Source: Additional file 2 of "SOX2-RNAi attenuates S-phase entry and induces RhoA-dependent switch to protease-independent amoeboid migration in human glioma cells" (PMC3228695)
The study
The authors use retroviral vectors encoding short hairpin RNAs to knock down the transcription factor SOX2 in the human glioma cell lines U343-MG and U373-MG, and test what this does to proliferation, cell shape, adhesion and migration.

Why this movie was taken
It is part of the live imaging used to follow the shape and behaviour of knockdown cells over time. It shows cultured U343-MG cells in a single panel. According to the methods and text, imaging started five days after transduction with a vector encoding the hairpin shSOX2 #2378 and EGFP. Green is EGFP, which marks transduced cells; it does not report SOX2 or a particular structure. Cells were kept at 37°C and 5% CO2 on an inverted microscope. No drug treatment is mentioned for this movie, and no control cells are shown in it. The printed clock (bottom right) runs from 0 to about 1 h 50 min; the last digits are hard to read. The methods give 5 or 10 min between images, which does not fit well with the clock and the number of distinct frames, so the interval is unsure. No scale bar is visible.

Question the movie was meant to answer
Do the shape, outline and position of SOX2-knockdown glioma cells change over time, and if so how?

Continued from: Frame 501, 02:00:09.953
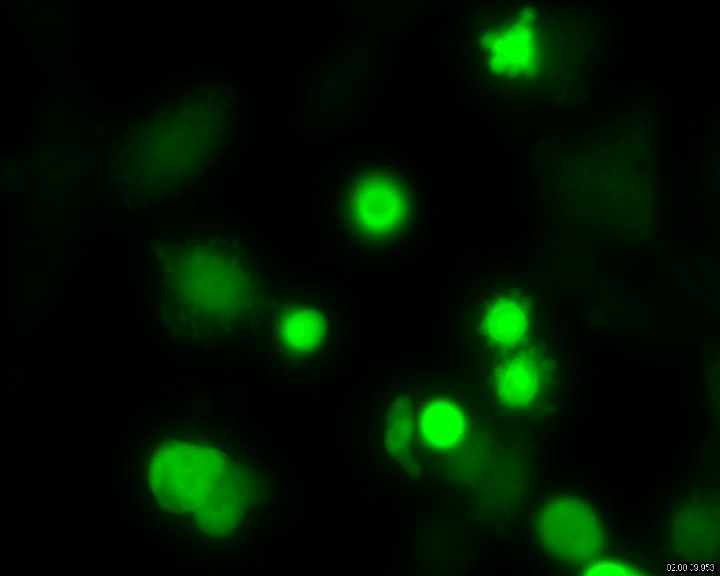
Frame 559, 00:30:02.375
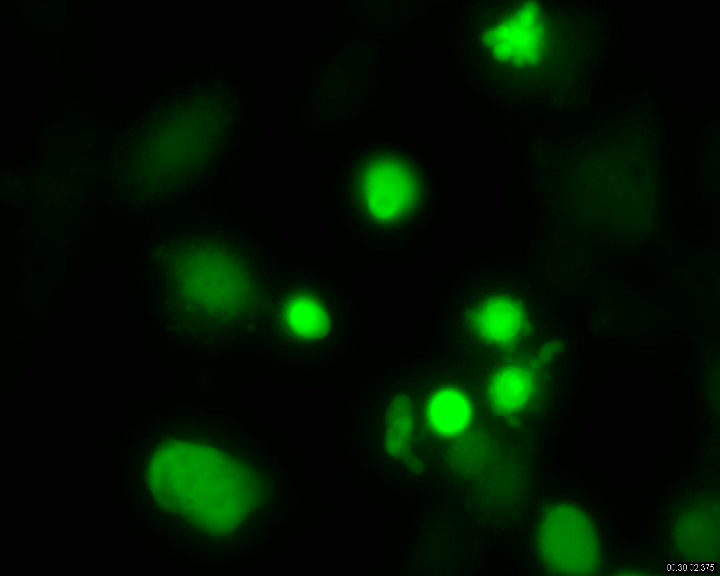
The formerly elongated cell stops blebbing: its remaining lobes and paler flap merge by about 02:30 into one smooth, oval body that hardly changes through the next 30 minutes. Its cortex has probably lost the local contraction that kept the lobes apart, which fits the swelling and energy failure I suggested. It keeps its EGFP, so gross rupture is unlikely, and a live cell that has relaxed remains possible, though it shows no re-spreading.

The lower cell of the studded pair moves its fine blebs to its flank, and by 00:10–00:30 some form a pale, beaded strand reaching outward while the body looks barer. Beaded strands like this shed fragments in apoptotic monocytes (PMC4490561), but a shorter strand came and went here in the previous pass, and no piece clearly separates.

The upper-central sphere's body shifts by about a third of its diameter, while the sharp ring at its centre stays almost where it was and so comes to lie at the edge as a rounded bulge by 00:30. It has therefore probably tipped or rolled off a small protrusion it already had, rather than resumed blebbing. The compact cell's sphere moves away from the unchanged pale body, but a thin, dim strand now shows in the space between them, so they may still be tethered.

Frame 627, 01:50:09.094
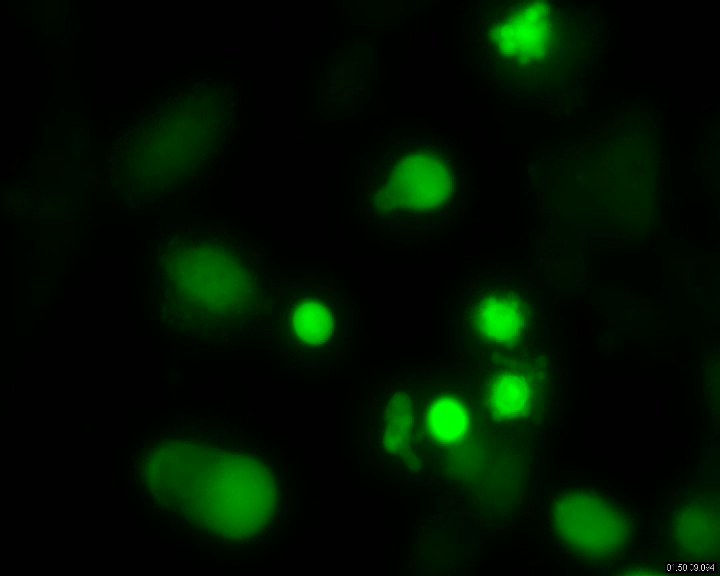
The lower cell of the studded pair may be starting to fragment. Its beaded strand first gathers into a rounded bead by 00:40, breaks up into several beads around 01:20, and by 01:50 is a scatter of pale pieces with gaps between them and the body. This fits apoptotic breakup, although thin tethers could be too dim to see and this cell has withdrawn a similar strand before.

The upper-central cell's body moves off its knob, which stays almost fixed; since 00:30 the body has travelled more than half its diameter, leaving the knob on a tapering neck by 01:50. The protrusion was probably there already, seen end on as the ring, so this is uncovering more than slow bleb growth. The knob may hold the cell to the dish while the body rolls or starts to crawl: in another film from this study, a smooth round cell elongates and moves off with such a knob behind it. The paler body may reflect focus, bleaching or slow EGFP leakage.

The formerly elongated cell is not as inert as I suggested. From about 01:10 its cytoplasm gathers toward one end, leaving a thick round body and a paler flap. Residual contraction could do this, but so could passive ballooning of weakly supported membrane as energy fails. It keeps its EGFP, so it has not openly ruptured.

The compact cell's pale body hardly changes, and the thin strand reaching toward it from the sphere persists, so separation is not certain.

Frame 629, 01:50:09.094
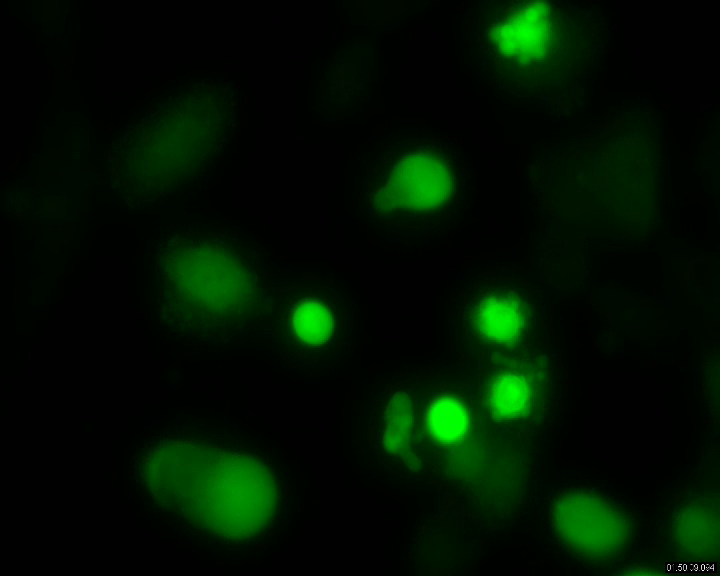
The cells show no change here: every outline, bleb and scattered piece matches, and the clock reads the same, so this is almost certainly the same image held rather than a new time point. It therefore says nothing about whether the upper-central cell's knob, the formerly elongated cell's flap or the studded cell's loose pieces are stable.

The movie thus leaves these SOX2-knockdown cells in mixed states. Some still carry blebs, some are smooth and rounded, and one may be fragmenting. Across the recording, shape changed far more than position for most cells, although the upper-central body ended by moving nearly its own diameter. The bright spread cell retracted slowly for hours, rounded up and did not re-spread, while a dimmer, beaded elongated cell kept its form to the end. Loss of adhesion with sustained cortical contraction, passing into slow, unsynchronised death in some cells, probably explains most of this. EGFP cannot identify the death pathway, and without control cells neither the rounding nor the likely deaths can be assigned to SOX2 loss rather than transduction or imaging stress.

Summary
The printed clock restarts four times, so the recording probably spans five passes and about 12 hours, with one new image every ten minutes. A glioma cell stays flat while its adhesions balance actomyosin tension, and it blebs where membrane detaches from a pressurised cortex. Most of these EGFP-marked cells were already rounded or blebbing at the start. In pass 1 their blebs reversed and changed sites with little net travel. A small cell lost its EGFP by 00:40 in pass 2, probably by lysis, leaving a faint disc. The upper-central and lower-right cells became smooth by 02:20.

The bright spread cell drew in one end from the start and was about 15% shorter by 00:50 in pass 3; it then rounded by 01:10 and blebbed strongly by 01:20. A smooth sphere probably lysed by 02:10. In pass 4 the formerly spread cell turned from fine blebbing to broad swelling. In pass 5 one of the studded pair may have begun to fragment by 01:50, while the upper-central body moved off a small knob that stayed in place. I saw no bright rounded cell spread again. Failing adhesion with sustained contraction, then unsynchronised death in some cells, probably explains most of this.

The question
Shape and outline change clearly; position changes much less for most cells. Rounded cells exchange blebs for new ones or become smooth: compare the upper-central cell at 00:00 and 01:30 (pass 1), 01:10 (pass 3) and 01:50 (pass 5). The elongated cell is spread in both pass 1 frames, contracted at 01:10, lobed at 00:20 (pass 4) and swollen at 01:50. A dimmer, beaded elongated cell keeps its form throughout. Small rounded cells shift, probably by drift; only the upper-central body makes a steady move, nearly its own diameter in pass 5, by rolling or early crawling.

The movie therefore answers the descriptive question clearly for these cells, but only partly for SOX2 knockdown. It has no control cells, EGFP does not measure SOX2, and only one cell was followed through rounding. The study's other films also show knockdown cells only: in one, blebs vanish between images ten minutes apart in the ROCK-inhibitor experiment, which supports a contractile cause for the blebbing.

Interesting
First, the retracting cell passes from large blebs to fine lobes to smooth swelling over several hours, and one large bleb seems to last about 2 h 40 min (01:40 in pass 3 to 01:50 in pass 4), whereas blebs elsewhere grow within tens of seconds (PMC9337749) and slow retraction marks apoptotic blebs in stem cells (PMC6414319). This could trace contraction giving way to energy failure. I am moderately sure of the sequence, less of the cause. Image F-actin, myosin and an ATP sensor, with ROCK or caspase inhibitors, at intervals of seconds.

Second, smooth spheres have different fates: one probably lyses, its residue staying in place, while the upper-central one later moves off a fixed knob that had probably been hidden beneath it, seen as a ring for over two hours. In another film of the study a smooth round cell elongates and moves with a similar knob behind it. Smoothness may thus precede either death or renewed movement. Confidence is moderate for the lysis and the hidden knob, low for the mechanism. Add a membrane-impermeant DNA dye, annexin V and an adhesion marker, with z-stacks.

Third, the compact cell's pale companion keeps its shape and EGFP for about four hours (00:20 in pass 4 to 01:50 in pass 5) while the sphere moves apart, with a thin, dim strand between them from 00:30 in pass 5. It may be a tethered extension or a resealed, nucleus-free fragment, but could be a separate cell. Confidence is low to moderate. Nuclear and membrane labels in z-stacks, plus photobleaching of one body, would test nucleus and connection.

